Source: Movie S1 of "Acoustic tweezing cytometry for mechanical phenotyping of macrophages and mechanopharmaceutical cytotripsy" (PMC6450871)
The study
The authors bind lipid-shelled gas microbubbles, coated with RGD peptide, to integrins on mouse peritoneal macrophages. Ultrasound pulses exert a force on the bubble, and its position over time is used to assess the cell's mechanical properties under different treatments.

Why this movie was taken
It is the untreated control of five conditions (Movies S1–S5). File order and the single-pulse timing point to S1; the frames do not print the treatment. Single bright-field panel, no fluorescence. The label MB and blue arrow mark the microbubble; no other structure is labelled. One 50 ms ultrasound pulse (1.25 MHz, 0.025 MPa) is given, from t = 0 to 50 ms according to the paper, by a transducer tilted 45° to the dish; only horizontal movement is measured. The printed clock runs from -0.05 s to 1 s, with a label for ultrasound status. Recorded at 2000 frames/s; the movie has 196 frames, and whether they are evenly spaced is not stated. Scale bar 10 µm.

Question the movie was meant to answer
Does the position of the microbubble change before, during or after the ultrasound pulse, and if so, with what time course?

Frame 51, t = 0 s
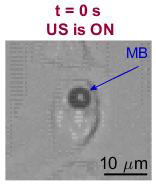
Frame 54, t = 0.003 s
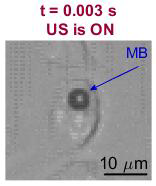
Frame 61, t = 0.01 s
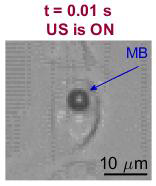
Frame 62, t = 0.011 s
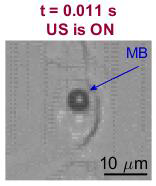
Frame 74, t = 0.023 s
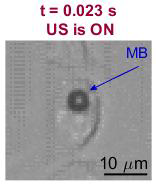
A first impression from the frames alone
The unrecovered shift looks like a fixed offset laid down during the pulse, not an unfinished slow tail. Seen in frames (values from the notes): shifts are about 0.4 µm at 0.003 s, 0.65 at 0.01 s and 1.05 at 0.05 s. What remains is about 0.65 µm at 0.06 s, 0.5 at 0.09 s, 0.3 at 0.31 s, 0.25 at 0.56 s and 0.2 at 1 s. Calculation: a linear power-law material (exponent about 0.3, constant force) fitted to the loading would leave about 0.46, 0.27, 0.09, 0.06 and 0.04 µm at those times. The excess is then about 0.16-0.23 µm at every time, including the first frame after load. Inference: the attachment probably has two parts. A viscoelastic actin cortex and membrane recover as expected, and an irreversible step of about 0.2 µm is complete by the first post-pulse frame. Integrin bonds rupturing and rebinding, bubble rolling or actin cross-link yield could each give this. A residual was already noted; its near-constant size from 10 ms after load is the new part. Confidence is moderate to low, because errors approach 0.05-0.1 µm. Treating the offset as separate from the loading creep makes the fit looser.

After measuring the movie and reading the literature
Pushed bubble returns incompletely; offset or slow tail unresolved
In one control macrophage, a bubble pushed once by ultrasound springs back only about 80% within a second, and the leftover fits a constant offset and a slow tail about equally well, so the movie cannot tell which it is.

What cannot be done comes first: the movie ends at 1 s, has one frame per 10 ms after the pulse, one pulse, and no measured force. None of the proposed causes (bond rupture, rolling, actin yield) can be tested here.

What is seen: a gas bubble bound to a macrophage is pushed for 50 ms and released. In S1, the only control cell shown, it moves 0.35 µm by 3 ms, 0.59 by 10 ms and 1.01 by 50 ms, then sits at 0.63, about 0.45, 0.27, 0.22 and 0.19 µm at 0.06, 0.09, 0.31, 0.56 and 1 s. Noise is about 0.02 µm and background shift below 0.03 µm at the end. About 19% is unrecovered.

The reader's calculation is right in kind. A power law fitted to loading predicts too full a recovery, and the excess is flat: 0.11 µm in the first frame after load and 0.13-0.15 afterwards. It is smaller than the stated 0.16-0.23, and the choice of tracker moves the late value between 0.08 and 0.34.

Whether this is a separate fixed step is undecided. With the exponent freed, a slow decay without any constant ties with tail plus constant (BIC difference 1.3; 6 of 7 trackers lean slightly to the constant). Simulation shows that the test would clearly detect a true 0.11 µm constant in only 1% of runs, so the tie does not count against it either. Plastic flow that grows along with the creep fits as well as an early step; a series dashpot fits worse, and a recoverable several-second model fits equally with more parameters. The late return is 1.3-2.1 standard errors from zero. A plain linear power law under constant force is excluded for this cell.

Across cells the positive excess appears in 3 of 5 (control, fixed, crystal-loaded) and not in 2 of 5 (soluble drug, beads), with one cell each. Against a pure slow tail, it fits worse than tail plus constant in 3 of 5 cells and on the paper's mean control curve read by eye, although two of those constants are negative. The fixed cell is in effect on a plateau, but its bubble shrank.

The source paper plots this residual for all groups and says that recovery 'often left a small, permanent deformation'; Figs 1, 3, 4 and S1 add nothing on recovery. The nearest opened paper, same technique in stem cells, leaves 0.28 of 1.45 µm after 50 ms pulses, and relates growing residuals to plasticity of the linkage. Magnetic-bead work reports partial recovery and discusses plastic deformation.

Conclusion: a correctly seen, already known incomplete recovery. The flat excess is real under one model; its meaning is open.

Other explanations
1. Separate early irreversible step (bond rupture, rolling, slip), the reader's view; about 20%, part of the 50% above.
- For: flat excess in S1; rms 0.0297.
- Against: plastic flow growing along with the creep fits the same (0.0293), so no discrete step is resolved; absent in 2 of 5 cells.

2. Plasticity growing with the creep, or a series dashpot; about 30%. Each also leaves a constant offset complete at release. Proportional plasticity ties with the step in S1; the dashpot is worse (0.0333, BIC -396 against -410).

3. Slow tail, no offset; about 40%.
- For: ties in S1, added constant -0.02 ± 0.06.
- Against: the list above; and S1's late return, -0.036 ± 0.021, -0.040 ± 0.030 and -0.053 ± 0.025 µm/s by tracker, is only 1.3-2.1 standard errors from zero, so continued recovery is suggested, not established.

4. Non-constant force. rms 0.0330, needs force to fall by roughly half; S1 radius changes by about 3%. Force is not measured in the movie. Unlikely.

5. Tracking artefact. The residual is far above noise; the excess size is not (0.08-0.34). S2 with the same trackers goes back to or slightly past zero, so the trackers do not create an offset everywhere.

6. Live actin cross-link yield. The one fixed cell, S4, keeps 0.25-0.30 of 0.36-0.48 µm, which speaks mildly against it, but its bubble shrank from 2.38 to 2.22 µm radius.

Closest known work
- PMC10590420 (opened, passages), nearest: same technique on human pluripotent stem cells. At 5% duty cycle (50 ms pulses) peak 1.45 ± 0.16 µm and residual 0.28 ± 0.10 µm (about 19%, as in S1), read as unrecovered deformation; it grows with pulse length and number, read as plasticity of the linkage. Differs: cell type, repeated pulses; no constant-excess test in the passages read.
- PMC6450871 (source, opened): same residual, called permanent; not decomposed.
- PMC7417586 (opened, passages): magnetic beads on cells and in collagen gels, power-law creep; cells recover only partially after one pulse; superposed-creep fits of relaxation in gels show incomplete recovery; permanent plastic deformation by bond rupture is discussed.
- Bonakdar 2016, 'Mechanical plasticity of cells': seen only in that paper's reference list; not opened, a lead only.
Left as new: only the flat excess over superposed loading creep in one control macrophage, which is model-dependent.

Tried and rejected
- First tracker run returned nothing. Template and small-window centroid trackers were pixel-locked or truncated; replaced, but their values are reported.
- Stage drift, duplicate frames and S1 bubble shrinkage rejected as the cause of the residual.
- Plain linear power law with constant force rejected for S1.
- My first draft said the bubble 'is still creeping back' and treated the tie as weighing against the offset. Standard errors and the simulation do not support either statement; both withdrawn. 'Dashpot nearly as well' also withdrawn.
- S6-S11 not opened (different, stronger repeated pulses).

